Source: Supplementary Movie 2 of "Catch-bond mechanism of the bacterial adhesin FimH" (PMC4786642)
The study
FimH is the mannose-binding adhesin at the tip of E. coli type 1 pili; it has a lectin domain, which binds mannose, and a pilin domain. The authors study how contact between the two domains affects binding, using structures, kinetics, simulations and tracking of live bacteria.

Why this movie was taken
It is part of the cell-tracking experiment comparing wild-type FimH-F18 with the variant Ala188Asp, in which the contact between the two domains is weakened. This movie shows the variant: piliated E. coli (host strain KB18) on a dish coated with mono-mannosylated BSA, without flow, at room temperature. Phase contrast, x20 objective, 4 to 5 frames per second over 5 min, starting about 1 min after the cells were added; played six times faster. No fluorescent marker. After a title card come raw grey images (1-16 s of the video), then raw (left) and binary (right) side by side (16-26 s), then binary only (26-42 s), with bacteria white on black after background removal and thresholding. No scale bar or clock is visible in the frames supplied.

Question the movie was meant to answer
How do bacteria carrying this FimH variant move on, or attach to, a mannose-coated surface without flow?

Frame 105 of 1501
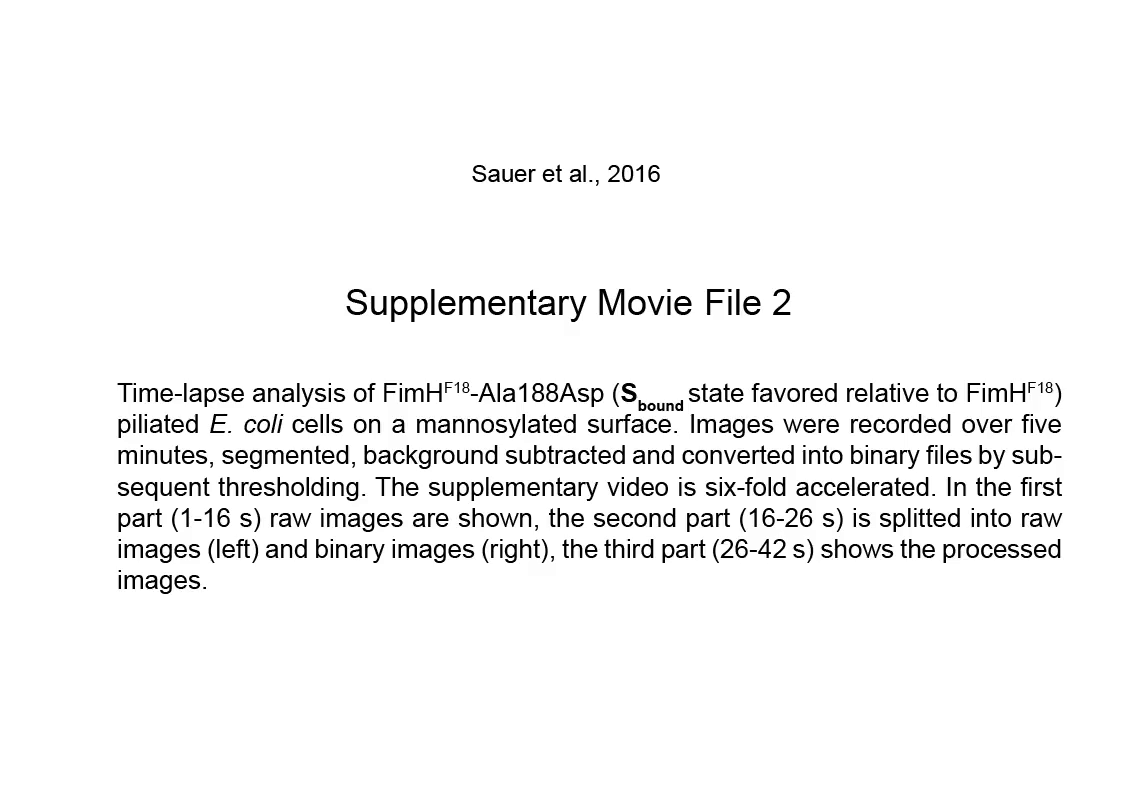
The system is an E. coli cell meeting a mannose-coated surface through type 1 pili, thin protein rods that each carry one FimH adhesin at the tip. FimH's lectin domain holds mannose, while its pilin domain anchors it to the pilus and, by touching the lectin domain, keeps the binding pocket in a weak, fast-releasing form. From other work, pulling forces such as flow separate the domains, and the lectin domain then tightens around its ligand and releases it far more slowly: a catch bond. In still fluid, wild-type FimH should therefore let go readily, leaving a cell free to move along the surface.

The Ala188Asp variant weakens the domain contact, so the title card describes its separated, ligand-bound state (S_bound) as favoured relative to FimH-F18. The experiment asks whether this shift alone, without flow, is enough to hold live bacteria in place. If so, I would expect many cells to stay put, with several pili probably sharing the hold, against any swimming or Brownian motion.

The frame shows only this card and no bacteria, so the state of the cells is still unknown. Recording began about a minute after the cells were added, so some may already be attached when they first appear.

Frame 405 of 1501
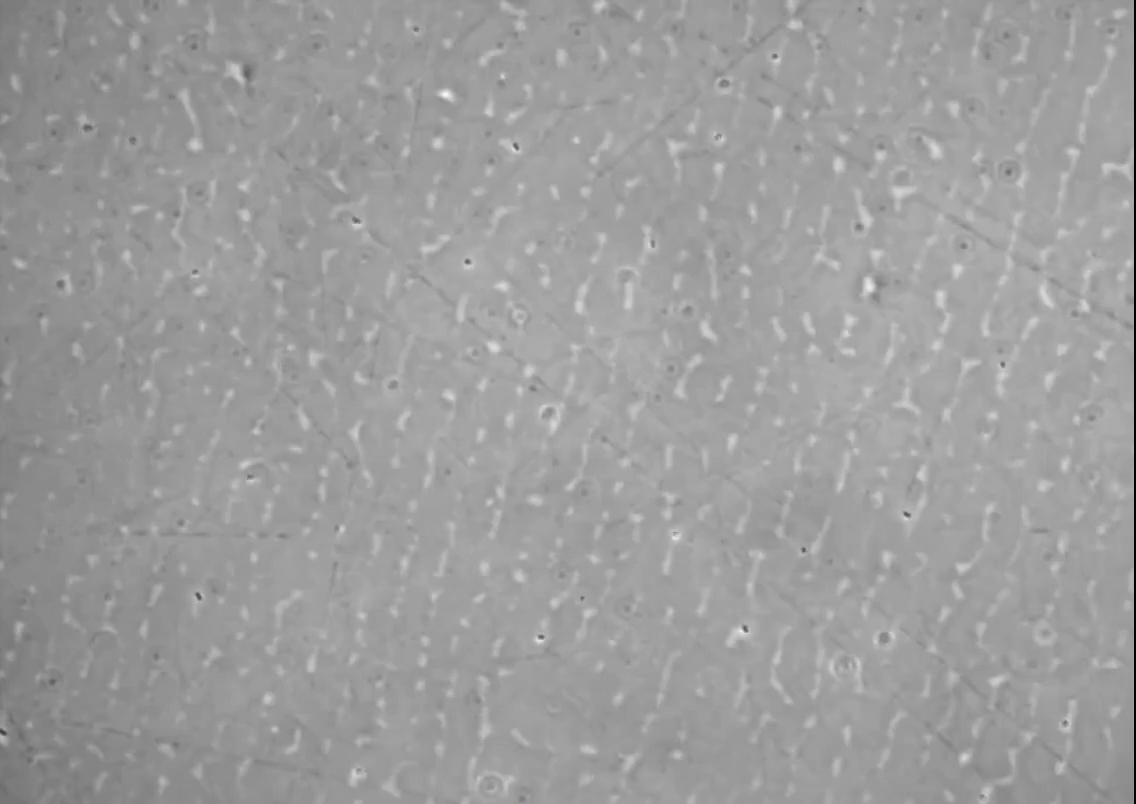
The E. coli population is now in view and probably split between cells at the mannose-coated surface and cells still in the fluid above it. Small, sharp dark bodies with bright halos, scattered singly, are the likeliest bacteria in the focal plane, close enough for pili to reach mannose. The fainter rings are probably cells above that plane, which would not be held by FimH, though some could be debris. The many pale patches and dark lines are more likely texture and scratches of the coated dish than bacteria, so they should not be counted as adhesion.

Being near the surface does not prove binding: a cell resting there or passing through would look the same in one image. Whether the weakened domain contact holds these cells without flow depends on whether the same sharp bodies keep their positions in later frames.

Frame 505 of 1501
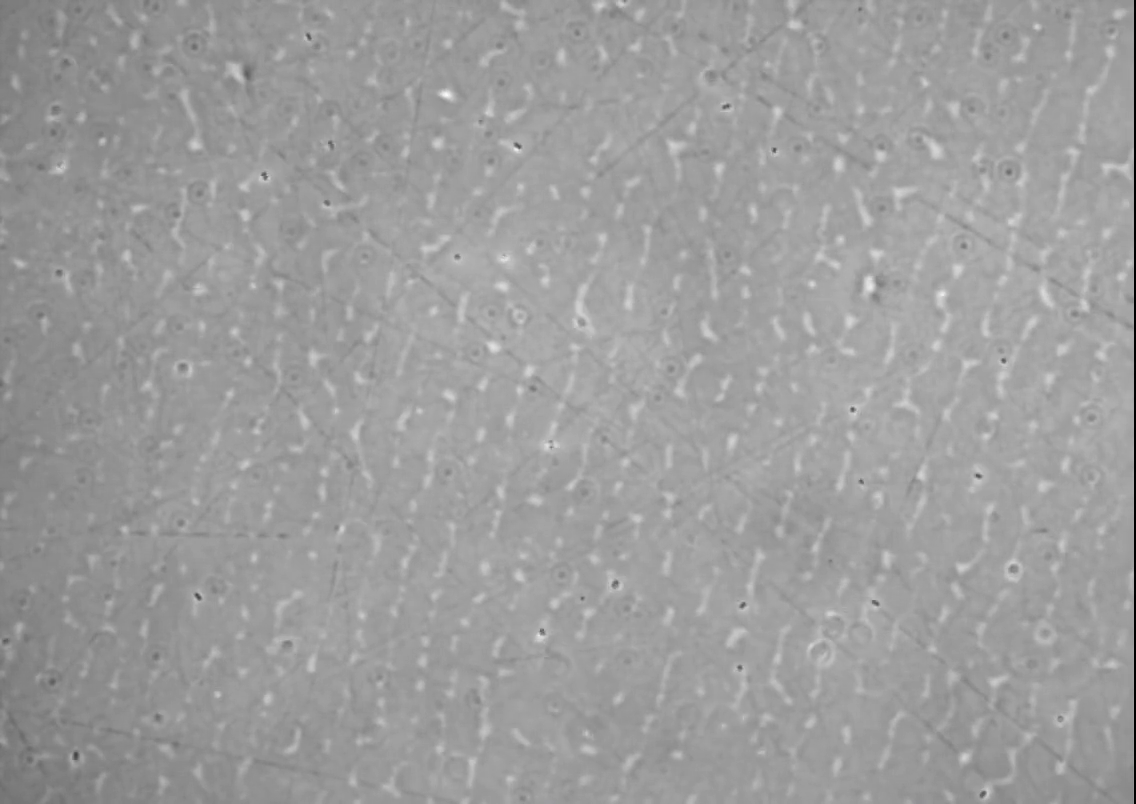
The E. coli population is still mostly mobile, with only a few cells held at the mannose surface. Most sharp bodies are not where they were. One near the middle of the dish shifts steadily sideways by several cell lengths before I lose track of it, so nearness to the surface is clearly not adhesion.

A few cells do hold their positions throughout. At least one changes orientation about a nearly fixed point, as if tethered by one or a few pilus tips. Another cell arrives and stays for several samples, while a long-resident cell is gone by the end, so capture and release probably both occur. Ala188Asp probably lengthens each FimH–mannose bond without making every encounter stick; successful capture would still need a suitably placed pilus and enough contact time.

Several faint rings I took for cells above the plane have not moved, so those are more likely debris or fixed marks. Without wild type for comparison, this holding cannot yet be credited to the mutation.

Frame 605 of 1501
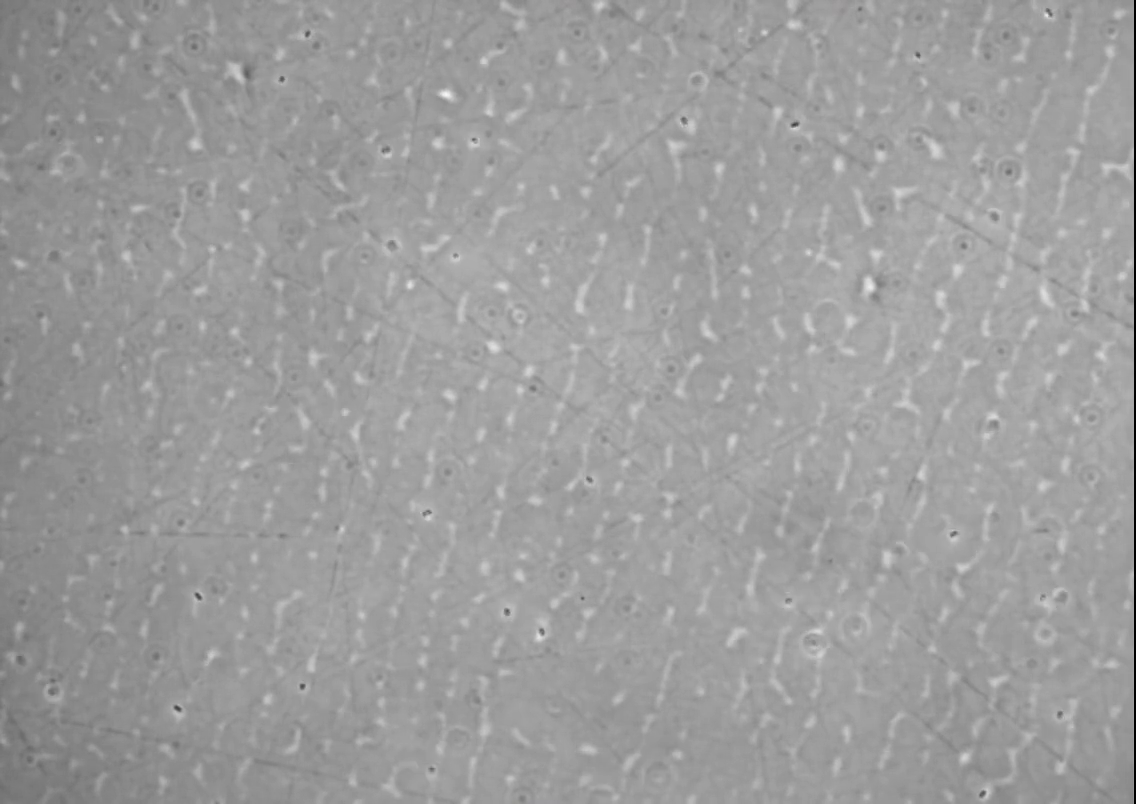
A small set of E. coli stays bound to the mannose surface while the rest keep exchanging, as expected if FimH–mannose bonds last but only some encounters form them. At least five cells keep their places throughout. One near the dish's lower right wobbles within about two body lengths, consistent with a flexible hold by one or a few pili. Another cell, absent at the start, settles lower left, turns briefly, and then keeps both its place and its orientation, as added pili would allow, so capture continues without flow.

Loss is just as visible. The cell that has been turning about one site since the early images keeps turning and then is suddenly gone. A tether of one or a few bonds would let go this way, although the last bond cannot be seen breaking.

The unbound cells move roughly one to two body lengths in about 0.7 s and tend to keep their direction from one step to the next, which diffusion alone would not give, so many are probably swimming. Some broad rings appear, shift and vanish, so those are probably mobile cells above focus; the fixed rings remain debris. Whether binding is accumulating needs counts over a longer period.

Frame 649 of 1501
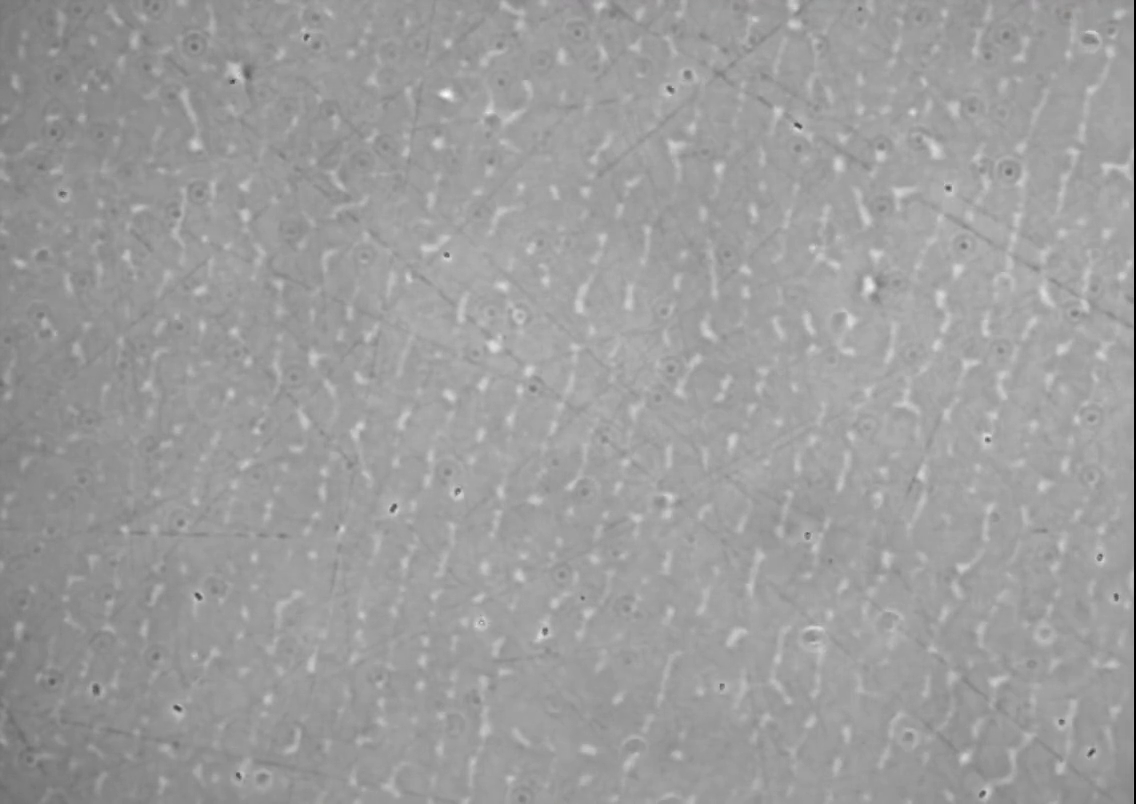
E. coli capture on mannose continues without flow, and three new events can be followed. Near the right edge of the dish, one cell arrives early and keeps its place to the end, and a neighbour shifts about a body length, then also stops. Left of centre, a third cell moves in over several body lengths, swings through new orientations for about 2–3 s, then stays fixed in both place and angle. That order, a flexible stop followed by a rigid one, fits FimH on one or a few pili taking hold before more pili bind; a nonspecific surface contact could look the same.

About seven earlier residents, including the flexibly held lower-right cell, remain within roughly one to two body lengths of their positions. No shear is available to pull their FimH domains apart, so the weakened contact may itself favour slow release, although tethered swimmers could still tug on their own bonds.

Another cell on the right lingers within about two body lengths, going from blurred to sharp, and may be loosely tethered or diffusing close to the surface. One near the middle lingers for a few seconds, then runs more than ten body lengths in about 3 s, as a swimmer would after a weak or brief contact. The population remains mixed.

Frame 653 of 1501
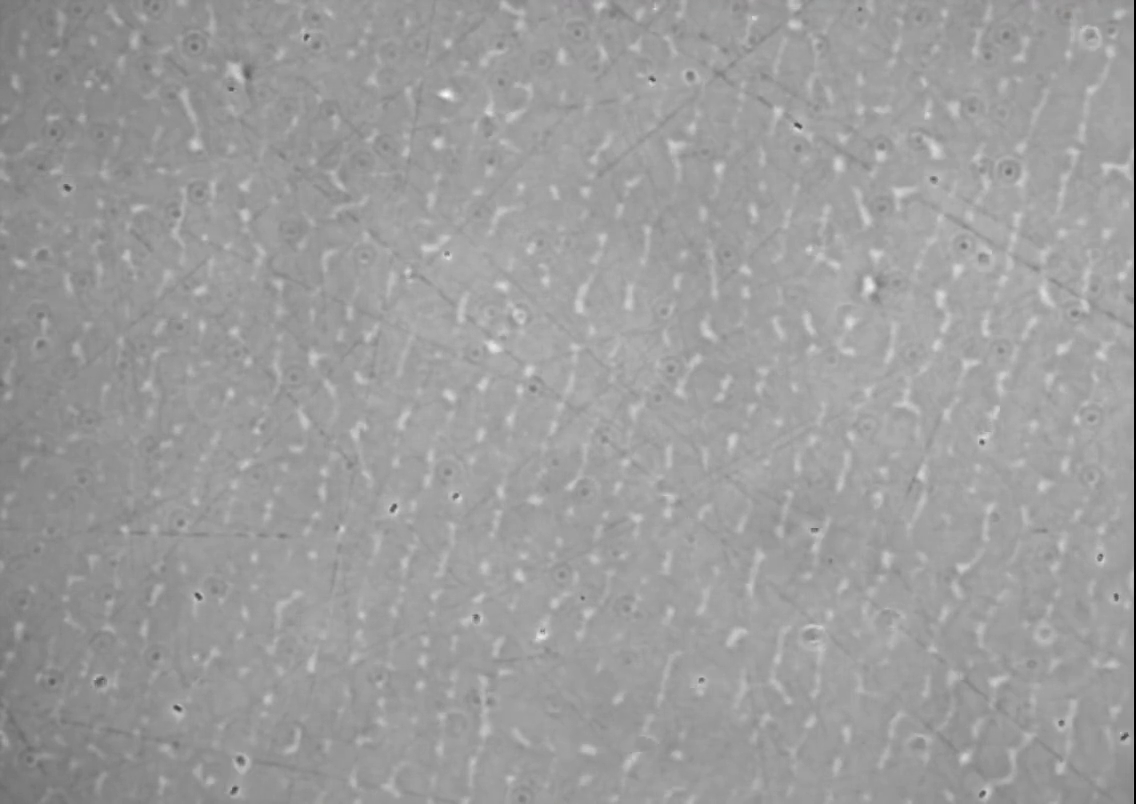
The E. coli population separates more clearly into held and unheld cells over this very short interval, probably about a second or less. At least nine cells, including the two recently arrested near the right edge, barely shift while others move one to two body lengths. Such firm holding is what several FimH–mannose bonds per cell would give, although nonspecific sticking could too.

A few cells behave in between. One right of centre shifts by less than a body length and swings to a new orientation, as a single flexible tether would allow, but free rotational diffusion could do the same so briefly. Near the lower middle, one cell sharpens with little sideways movement while its neighbour loses its dark body, so they probably move vertically or tilt; the blurring alone does not show that FimH has let go. The larger steps elsewhere suggest swimming, since diffusion would usually carry a cell less far in this time.

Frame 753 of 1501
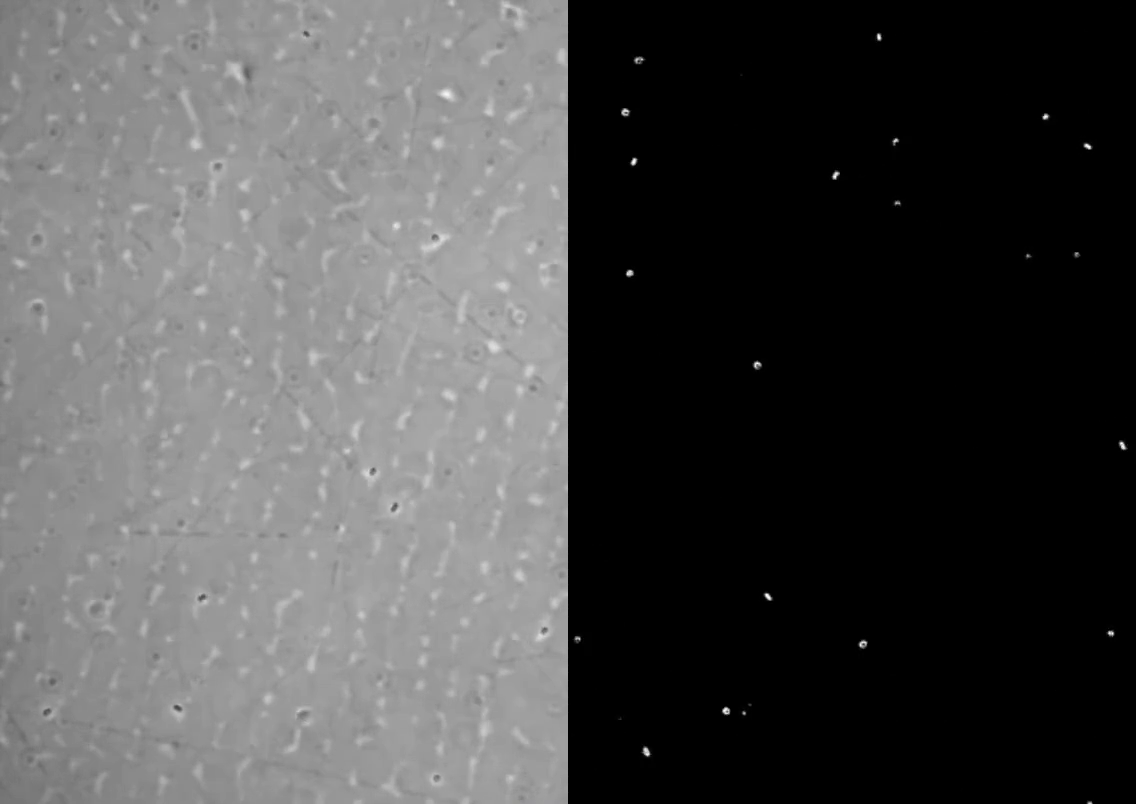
The Ala188Asp cells remain split between firm residents, pivoting or loosely held cells, and free traffic, now over about 20–25 s of real time. In the raw half, several earlier residents (toward the lower left, near the midline and near the top) keep their places, as several FimH–mannose bonds per cell would allow. The cell captured left of centre holds one angle nearly throughout. Another cell arrives at the far lower left and stays. Other sharp cells, including a pair at the bottom, have gone, so holding is still not universal.

One resident changes how it is held. The rod at the lower left has lain at a single angle since the first images, but near the end of this interval it begins to swing while its centre barely moves. A cell held by many pili should be rigid and one held by few should pivot, so some of its FimH bonds have probably released while at least one remains. A push from Brownian or flagellar motion alone seems less likely, because it held its angle so long before.

The thresholded half repeats the left part of the field from about 50–60 s earlier, so the pivoting and drifting cells seen there are earlier events, and a resident absent from it had simply not arrived yet.

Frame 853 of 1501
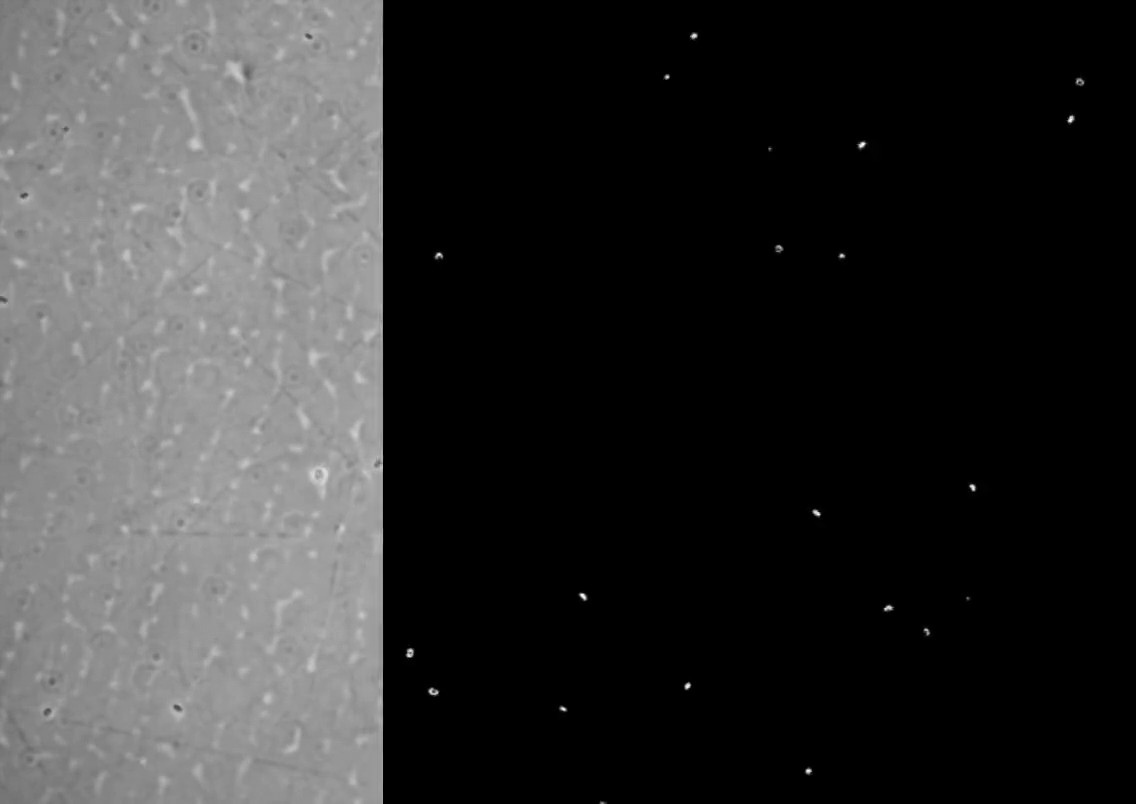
FimH-bearing cells again show capture, persistence and loss without flow, over about 20–25 s. Two lower-left residents and one near the top keep their places. Right of centre in the raw half, a recently arrived cell shifts by less than a body length, then stays fixed, consistent with added FimH–mannose bonds tightening its hold.

Two long-held cells let go, and both loosen first. The lower-left rod that had begun to pivot keeps swinging about its site for roughly 10 s, shifts by about a body length, and then is gone from one sample to the next. The cell captured earlier beside the newly fixed one starts to turn after about half a minute at a constant angle, and leaves its site within a few seconds. It then wanders several body lengths while repeatedly changing focus, which fits hindered diffusion or weak, brief contacts better than fast swimming. A rigid hold that turns into a pivot before release is what stepwise loss of several pilus bonds would give, though the bonds themselves are not visible.

Prolonged attachment is therefore not irreversible. Residents hidden as the raw view is wiped away cannot be counted as detached, and the thresholded half still replays earlier cells.

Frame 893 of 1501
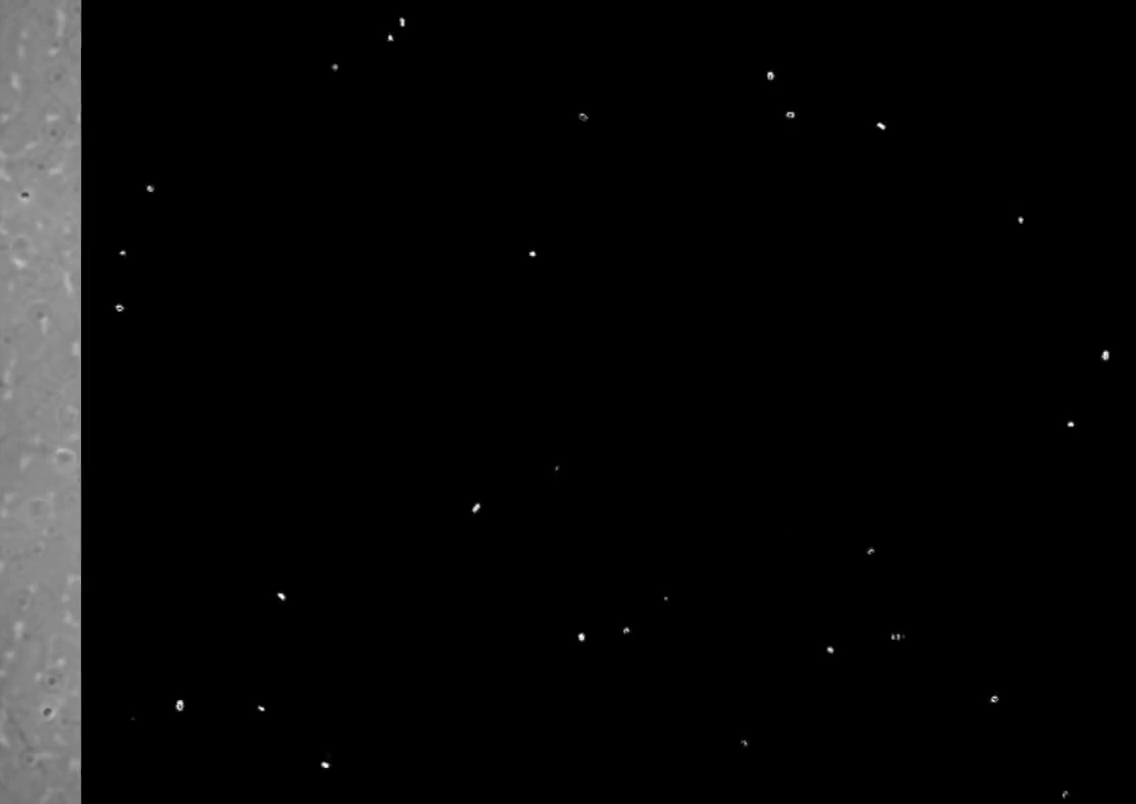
The Ala188Asp cells that can still be followed in the present show persistence but no new capture or loss, over about 8–10 s. In the shrinking raw strip, the two lower-left residents and one cell near the upper left edge keep both place and focus until the strip closes over them or the interval ends. One of the lower-left pair was captured long before, so its FimH–mannose hold has probably lasted over a minute in still fluid.

A mobile cell meanwhile enters from the left, passes within a few body lengths of the upper resident and moves off across the strip, while the resident stays where it was. Two cells in the same fluid, close to the same surface, thus behave differently: one is held, probably by FimH although nonspecific sticking remains possible, and one is not. Nearness alone does not hold a cell, and no bulk flow is carrying the field along, since neighbouring cells do not share a direction.

The thresholded view that takes over is a replay of roughly 50–60 s earlier. The cell that stops and then reorients left of centre, and its neighbour that lingers and runs off, are the events already described and add no second capture.

